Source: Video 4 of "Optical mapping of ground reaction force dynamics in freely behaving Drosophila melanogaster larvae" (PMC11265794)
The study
The authors put small Drosophila larvae on soft optical microcavities (a transparent elastomer between two thin gold mirrors) and use light interference to map how the freely moving animal presses on the substrate.

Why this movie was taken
It records bilaterally asymmetric behaviour of the anterior body (headsweeps, labelled "thoracic behaviours"). One wild-type Canton S larva, probably second instar (about 1 mm), on a collagen-coated microcavity; such larvae move surrounded by a water droplet. This is raw reflected light, in grey levels, not a computed displacement or stress map. Brightness varies periodically with local cavity thickness, so outlines and rings are interference fringes, and crowded fringes mean a steep change; brightness alone does not give push or pull. The paper notes that mouth hooks give overlapping fringes. The ventral surface has repeated denticle bands separated by naked cuticle. Single panel after a title card; no labels mark body parts. Scale bar 150 µm. No clock is printed; WARP recordings were made at 120 frames per second, but playback speed is not stated.

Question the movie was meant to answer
How does the larva's contact with the substrate change over time around a headsweep?

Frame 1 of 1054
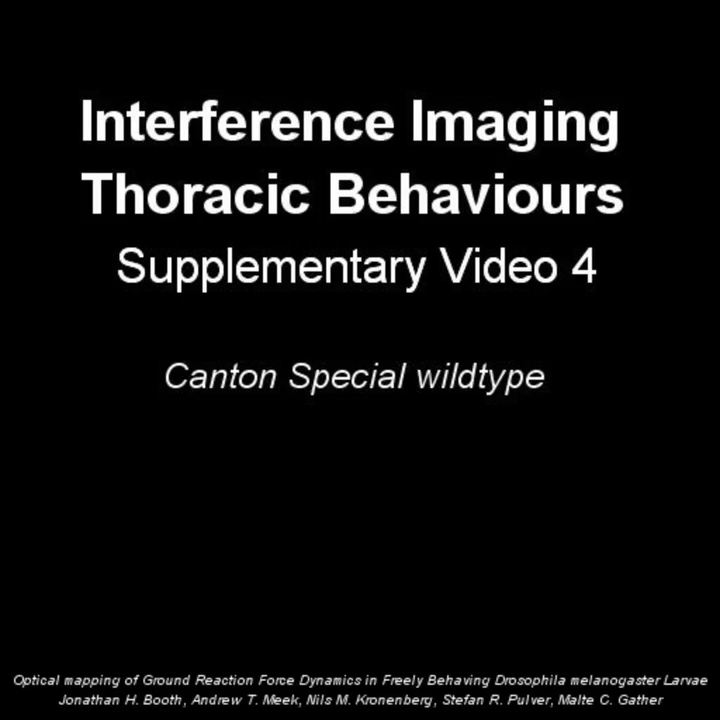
A Drosophila larva is a soft crawler with no limbs and no rigid internal skeleton. Its segmentally repeated body-wall muscles pull on the cuticle and squeeze a fluid-filled body, so each contraction bends, shortens or stiffens the animal. Rows of ventral denticles, separated by naked cuticle, and the mouth hooks at the head give it grip, while the water around it can add capillary and adhesive forces. In other work, forward crawling is driven by contraction waves passing from tail to head at similar strength on both sides. In a headsweep, segmental circuits in the nerve cord instead contract the thoracic and anterior abdominal muscles more strongly on one side, swinging the head to sample its surroundings and often to choose a new direction.

To swing its front end, the larva probably has to free the head and thorax while more posterior segments hold the ground. The experiment tests this by letting a wild-type Canton S larva deform a soft microcavity, whose interference fringes follow local thickness and so show where the body loads the substrate, though not by themselves whether it pushes or pulls.

This opening frame is only a title card naming the genotype and behaviour; no larva is visible, so its posture and contact are still unknown.

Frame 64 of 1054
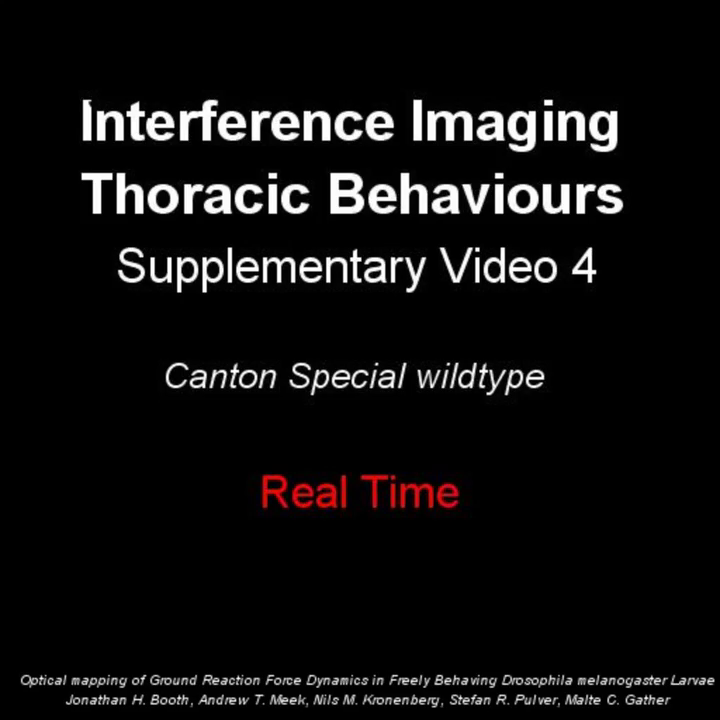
The larva is still out of view, so nothing about its posture, grip or headsweep can be read yet. The title card has only gained the words "Real Time", which matters biologically because it means the movements that follow should play at the animal's own pace, at least in the section this card introduces.

That pace will help separate the possible causes of a change in contact. In other work, a forward crawling wave takes roughly a second to pass from tail to head, and headsweeps take from a fraction of a second to a few seconds, as expected for muscles driven by motor circuits. Fringes that shift on that timescale together with a bending body would fit muscle action, whereas slow drift without movement would more likely reflect the surrounding water or gradual relaxation of the elastomer.

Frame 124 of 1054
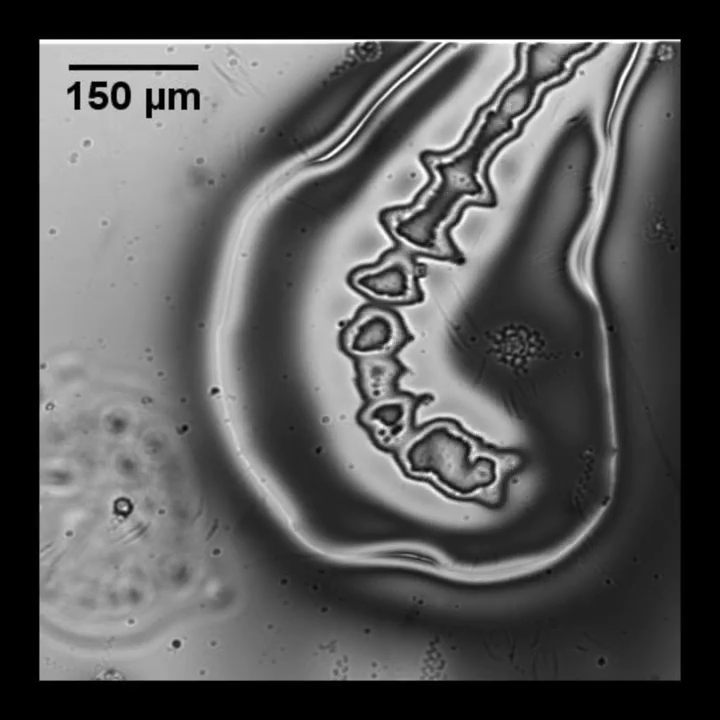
The larva has come into view with its rear body curved, one end turned to one side while the rest of the trunk runs out of the field. That end splits into two prongs and shows none of the tightly nested fringes expected under mouth hooks, so it is probably the tail resting on paired terminal processes, with the head out of view; movement must confirm this. The curve need not be an active sweep. In other work, the bend left by a headsweep is passed toward the tail by later peristaltic waves until the body is straight (PMC3156121), so this may be what remains of an earlier turn.

The animal loads the gel segment by segment: wide, pointed patches alternate with narrow waists about every 60–80 µm, probably denticle bands and naked cuticle. Closed fringes within the patches near the bend show local thickness peaks or dips, so grip is uneven along the body. The smooth line enclosing the larva is probably its water droplet's edge, where surface tension can also deform the elastomer.

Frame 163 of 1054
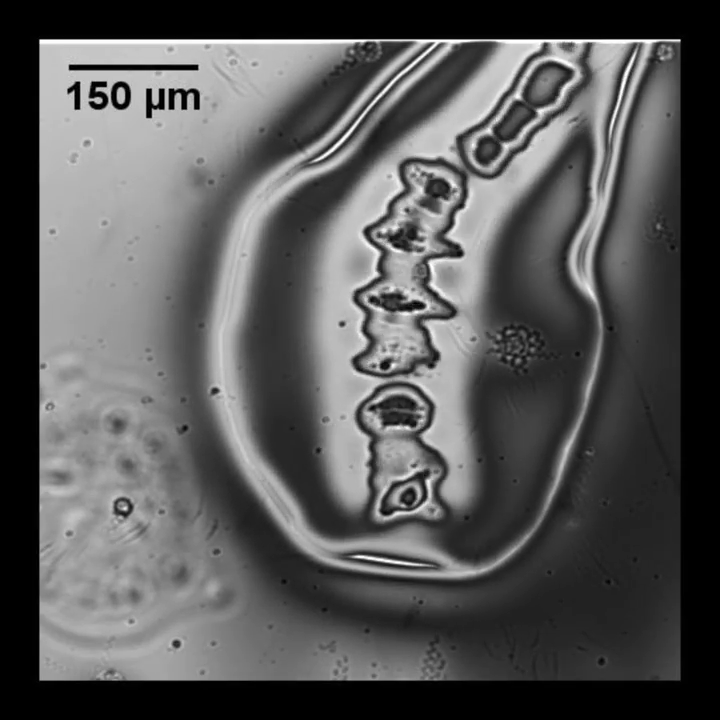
The larva starts a forward crawling wave at its tail. The tail swings about 120 µm round into line with the trunk and the rear shortens, while pads a few segments ahead hold nearly the same ground, as expected if they anchor the body while longitudinal muscles behind them contract. Late in the swing the forked tip becomes a smooth, rounded contact, then a fork with a closed fringe returns in the new position, so the tail probably lifts its prongs and replants them.

With the tail set down, a break in contact opens a few segments ahead of it and runs about 200 µm headward. Segments in its wake settle as wide bands with dense, fine fringes, strengthening the denticle-band reading. Probably each segment is lifted, carried forward and replanted in turn. This is the tail-to-head order known for forward crawling (PMC3156121), and it supports reading the forked end as the tail. A narrow gap remains between the tail pads and the trunk after the break has passed.

The droplet's edge draws in on the side the tail left, showing that the water follows the body.

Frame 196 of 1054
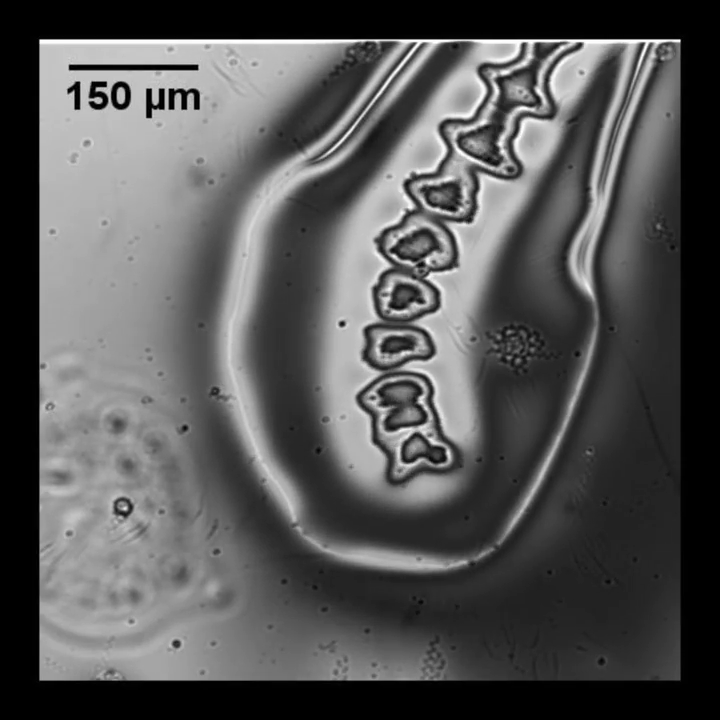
The larva lets its wave pass out of view and comes to rest, drawing its tail up behind the trunk. The forked tip moves headward by about 40 µm, in a graded pull spread over a good part of this stretch, and the last segments shorten. Longitudinal muscles there probably contract on both sides, slightly more on the concave side, since the tip tilts that way. In other work the head and tail move forward together once a wave reaches the front (PMC9199175), so this pull may mark the wave arriving at the head, which lies outside the field. The droplet's rear edge retreats with the tail.

The contact break has closed or left the field. Behind it, the wide, spiked bands become compact, rounded pads with closed fringes, separated by narrow gaps or waists, probably as each denticle-bearing fold rounds up and the intervening cuticle lifts. These pads shift by only about 25 µm or less, so the trunk is not stepping. It seems to be pausing on a row of separate segmental footholds.

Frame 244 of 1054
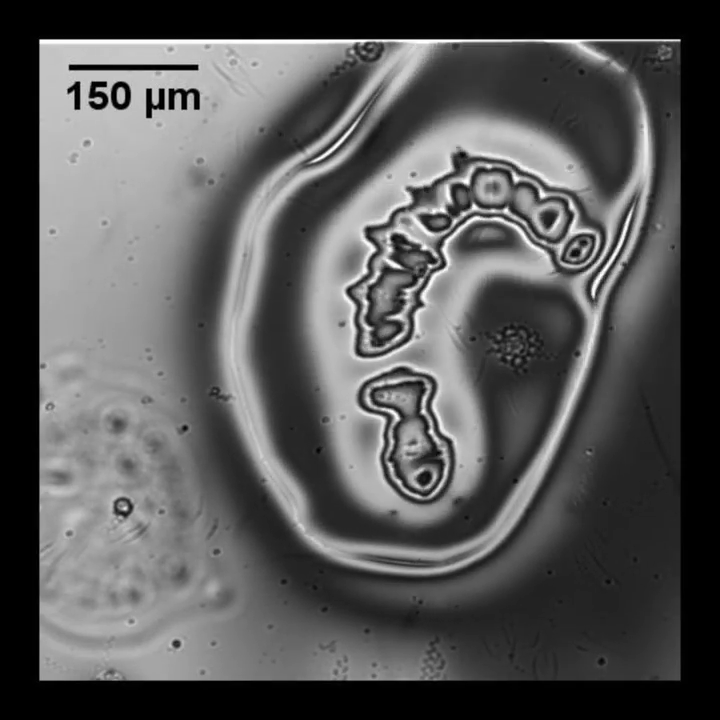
The larva first settles its whole trunk onto the gel, then throws its front end into a deep headsweep. Contact spreads from the anterior trunk toward the tail: the resting pads lose their closed fringes and merge into one broad, jagged-edged contact, and even the gap ahead of the tail closes for a moment. Dark inner fringes along the trunk's axis drop from about half of the area to about a tenth just before the swing. The larva is probably pressing its denticle bands and the cuticle between them down together, as a broad anchor from which to free the head. Meanwhile the tail, after drawing in slightly more, extends again by about 35 µm and shows a three-cornered closed fringe, perhaps a terminal anchor.

The front then hooks round abruptly. It carries narrow contacts and a terminal patch with two spots, almost certainly the mouth hooks, which makes this end the head. Strong one-sided contraction along the smooth inner edge, with the outer side kept extended, fits the swing; in other work this contraction is centred on the first abdominal segment (PMC3156121). As the head swings, the trunk regains inner fringes, the gap ahead of the tail reopens, and the tail narrows to a rounded contact without its corners. The rear anchor is therefore disturbed by the swing, although the tail does not step.

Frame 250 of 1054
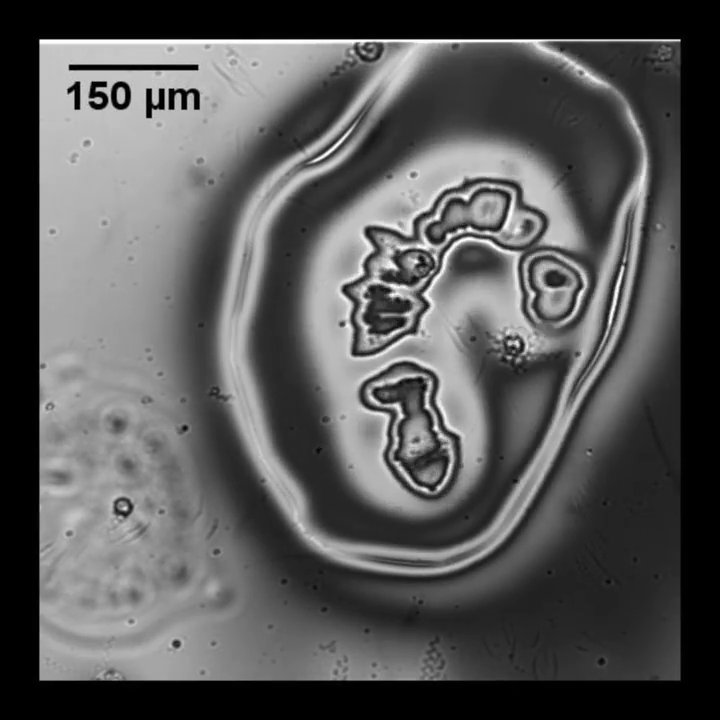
The larva drives its headsweep further round, folding its front toward its own tail. The leading contact travels roughly 75 µm between its old and new front edges, while the trunk pads beside the gap barely move. This supports a posterior anchor with strong one-sided contraction in front of it.

As it turns, the larva reduces and redistributes its anterior contact. The pointed outer-side contacts at the bend's shoulder break off and fade while the inner edge stays nearly continuous, as if the stretched outer flank peels up. The two-spotted patch merges with the pad behind it and disappears, leaving a broader lobed pad that then separates from the contact behind. The mouth hooks have probably let go, leaving an anterior thoracic pad bearing load, with the segment behind it lifted.

The tail stays planted as a rounded contact, though the fringe inside it blurs and shifts, so its load is probably redistributed even without stepping. The droplet's pinched edge follows the head, so capillary force may change alongside muscle force.

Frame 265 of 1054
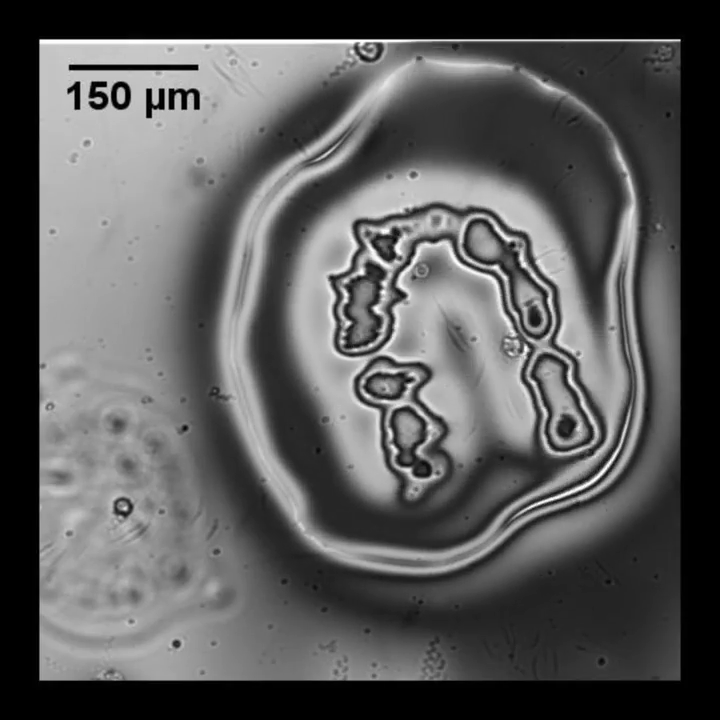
The larva carries its headsweep into a hairpin, reaching its head back alongside its own tail, probing the gel, withdrawing and reaching again. The quick initial thrust fits inner-side muscle contraction bending the body while fluid pressure extends the front through a thin, beaded neck contact. At full reach a two-spotted tip becomes a separate oval with tightly nested fringes, a steep local deformation probably made by the mouth hooks. That grip is brief and fades in steps: the oval first slides back and loses rings, then shrinks to two spots and disappears, by which time the leading contact has withdrawn by roughly 70 µm. The head is probably pulled back partly loaded before it lifts. A long, two-part pad then advances again, slightly farther from the tail.

The trunk behind the bend changes with the head. During the thrust its contact fans out into wide outer spikes with fewer closed fringes, as if braced; as the head withdraws it narrows, regains ringed pads and joins the front through a smoother bridge whose crest moves inward. The pad just behind the gap shifts by only about 15 µm, but the trunk edge ahead of the gap creeps outward by 20 µm or more, and the tail sets down a thin terminal prong. The posterior anchor holds, but it gives a little. The droplet bulges beside the head and retreats behind the bend.

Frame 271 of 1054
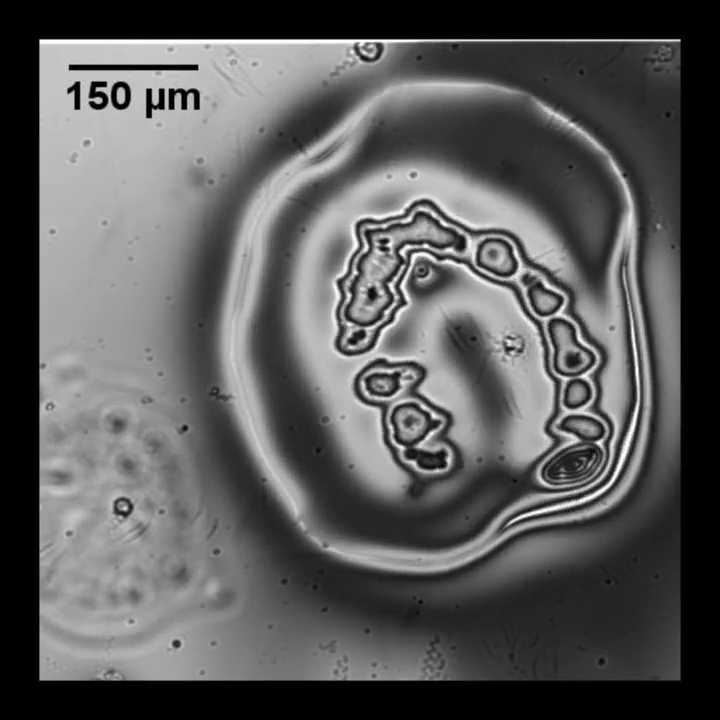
The larva plants its head at the end of the reach and spreads its load along the front. A separate oval appears abruptly ahead of the leading pad, about 40 µm beyond its old edge, then widens with tightly nested fringes. This sudden arrival favours a head being set down over one sliding forward, unlike the graded slide back that ended its previous grip. The crowded fringes fit mouth hooks deforming the gel steeply, though not whether they push or pull; the nearby droplet edge may add capillary force.

Behind it, the long pads divide into a chain of smaller contacts, probably as the thoracic cuticle folds between loaded regions. The front also bows outward, widening the hairpin, perhaps as the inner-side muscles ease. Trunk contact spreads back across the bend, reversing its earlier unloading. The gap persists. The tail's thin terminal prong loses contact, but the pads in front of it stay down, so the rear anchor is trimmed at its very tip rather than visibly released.

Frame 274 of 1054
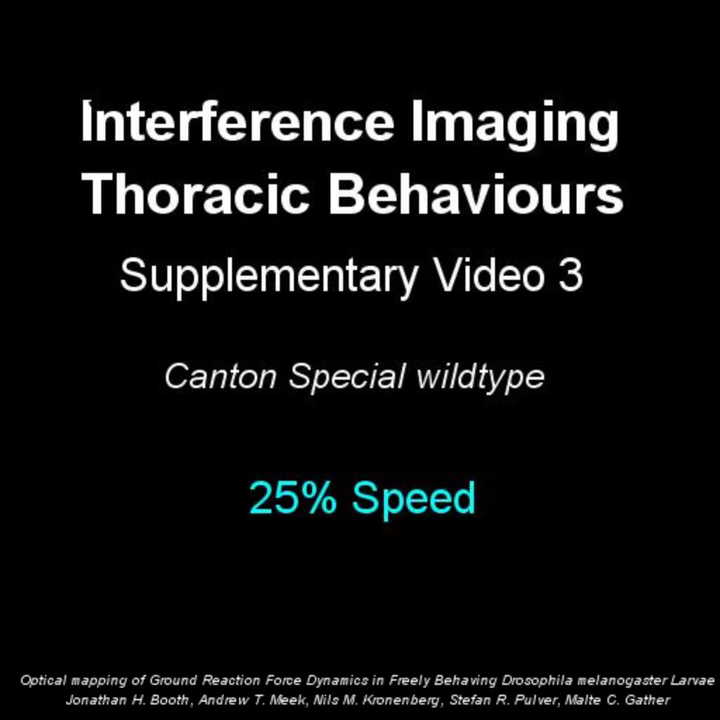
The real-time view of the larva ends here, just as its head was planted and its tail tip had lost contact. The cut to a title card is not a change in contact, so whether the rear anchor went on to release is still unknown.

The card announces 25% speed, so movements in the next section should take four times as long as in the animal: a one-second crawling wave would fill about four seconds. The remaining length would roughly suit a slowed replay of the same headsweep, but the larva must reappear to confirm that.

Slowing it should help with steps that were nearly instantaneous before: whether the mouth hooks let go before the front bends, whether the head lifts and lands or slides, and how the headward contact break is handed from one segment to the next. Slower apparent movement should not be read as weaker or slower muscle contraction.

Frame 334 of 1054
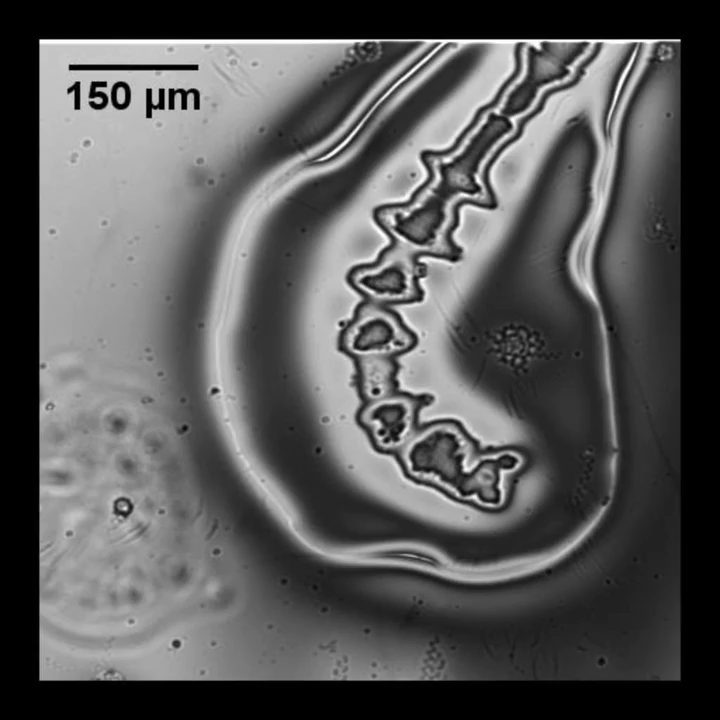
The larva is back in the curved posture that opened the real-time section, so this is probably a slowed replay of the same episode, though only the movements to come can confirm it. Its forked tail is on the gel with a small closed fringe on one prong, and the head is out of view. The bend is therefore a curve of the rear body, perhaps left by an earlier turn, and not the headsweep itself.

Contact is continuous from trunk to tail, with no break yet. Most pads, probably denticle bands, enclose their own fringe, but a straight-sided stretch a few segments ahead of the tail lacks one, so the gel is deformed differently there, probably under naked cuticle. This gives a baseline for following the tail's release and the contact break.

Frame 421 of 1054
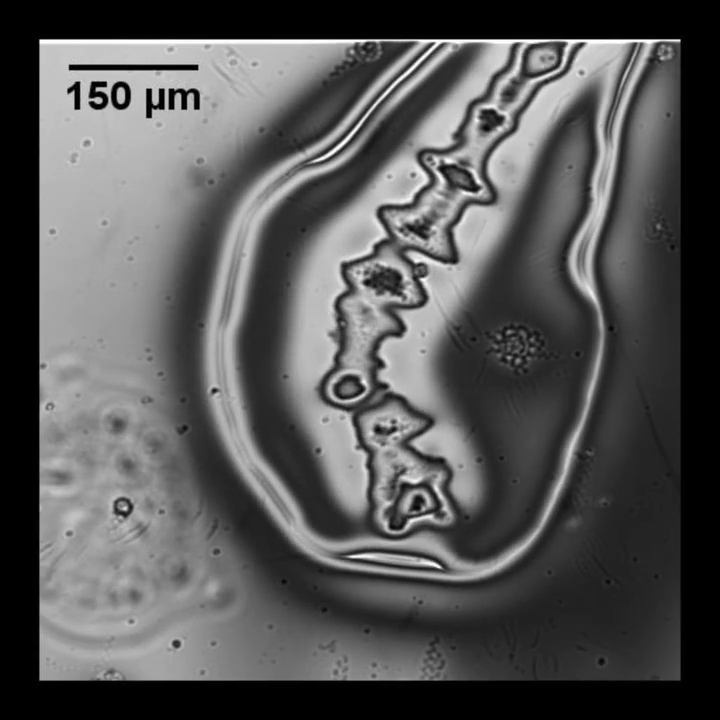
The larva is pulling its tail in behind the trunk, and the same moves as in the real-time section confirm that this is the slowed replay. The load on the tail changes before it moves: its closed fringe widens, then breaks into crosswise stripes, probably as contracting muscles fold the cuticle. The rear then shortens and its tip swings about 120 µm toward the trunk's line, while trunk pads a few segments ahead hold their ground as anchors.

The fork gives way to a smooth, rounded contact only after most of this travel, then returns with nested fringes. The tail probably slides partly loaded, then lifts its prongs and resets.

Fine, speckled fringes, perhaps denticles pressing the gel, then spread into more anterior pads, as the forward wave prepares to move on. The break itself has only begun to open beside a small ringed contact and has not yet travelled.

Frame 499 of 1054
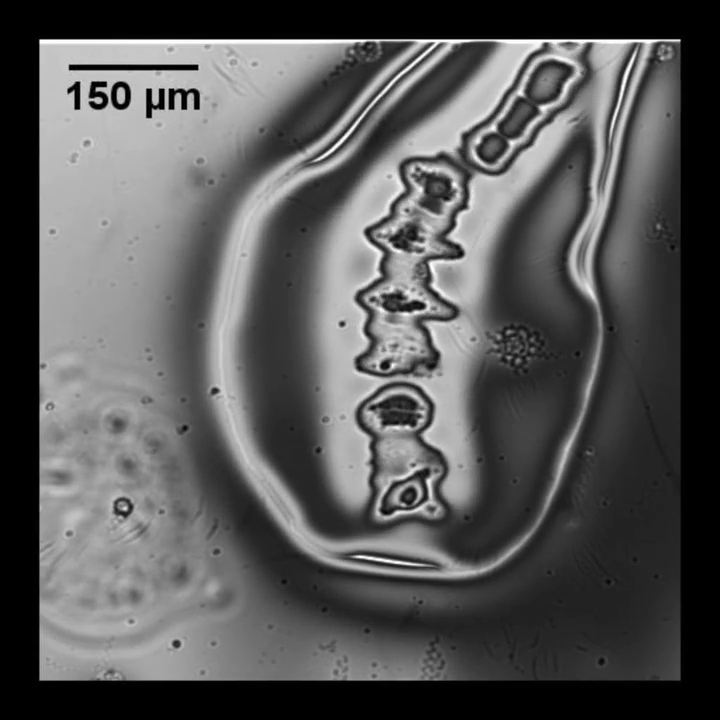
The larva is passing its forward crawling wave through the trunk, and at this speed the contact break can be followed headward segment by segment. The small ringed contact narrows to a beaded strand before contact parts there. The break then moves about 200 µm headward, passing several segments. Longitudinal muscles probably contract each segment in turn, folding and lifting its ventral cuticle so that it can advance without dragging its denticles.

Behind the break, the larva sets down one wide pad after another, roughly 70 µm apart, each with dense inner fringes. Once planted, these pads barely move and lie in a straighter line, so they probably serve as new anchors while straightening the rear trunk. The tail shifts by less than 20 µm.

Ahead of the break, pointed contacts become smoother, narrower blocks with closed fringes, suggesting that load is redistributed before these segments lift. A narrow gap also opens a segment ahead of the tail, perhaps a cuticle fold.

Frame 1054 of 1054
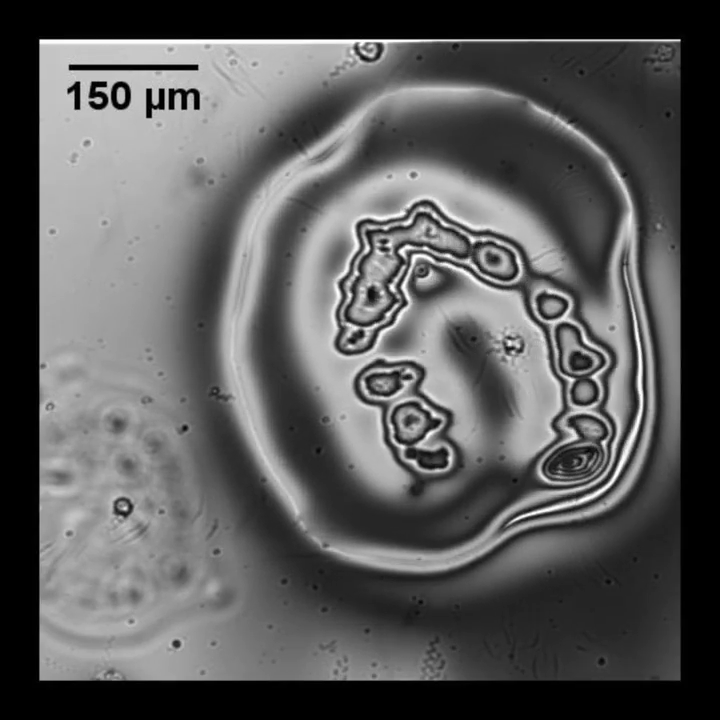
The larva goes from crawling through a rest and a whole-trunk brace into a deep headsweep, and ends folded into a hairpin. As the wave leaves, it draws in its tail and its trunk pads round up into separate, ringed footholds, the state the movie labels "pre-turn rest". It then re-extends its tail while contact spreads from the anterior trunk tailward. The pads lose their rings and blend into one jagged sheet, and the gap ahead of the tail closes; the movie labels this "pre-turn deploy", a blending of the denticle-bearing protopodia. This probably braces the rear before the head is freed. The two frozen views are editing, not pauses by the animal.

Only then does the front swing, probably by stronger inner-side contraction with body fluid keeping the outer side extended. The gap reopens as it swings, and the braced sheet breaks back into ringed pads. The head plants an oval of nested fringes beside the tail, slides back and loses it, then plants another about 150 µm from the tail.

At the end, trunk contact has narrowed and the thorax rests on a chain of small ringed contacts. The rear holds, but not rigidly: since the brace, the trunk pad ahead of the gap has moved about 60 µm, mostly toward the outer side, the pad behind the gap about 30 µm, and the tail's main contact has shortened by about 35 µm. Unloading or sliding could explain this, and full release is never shown.

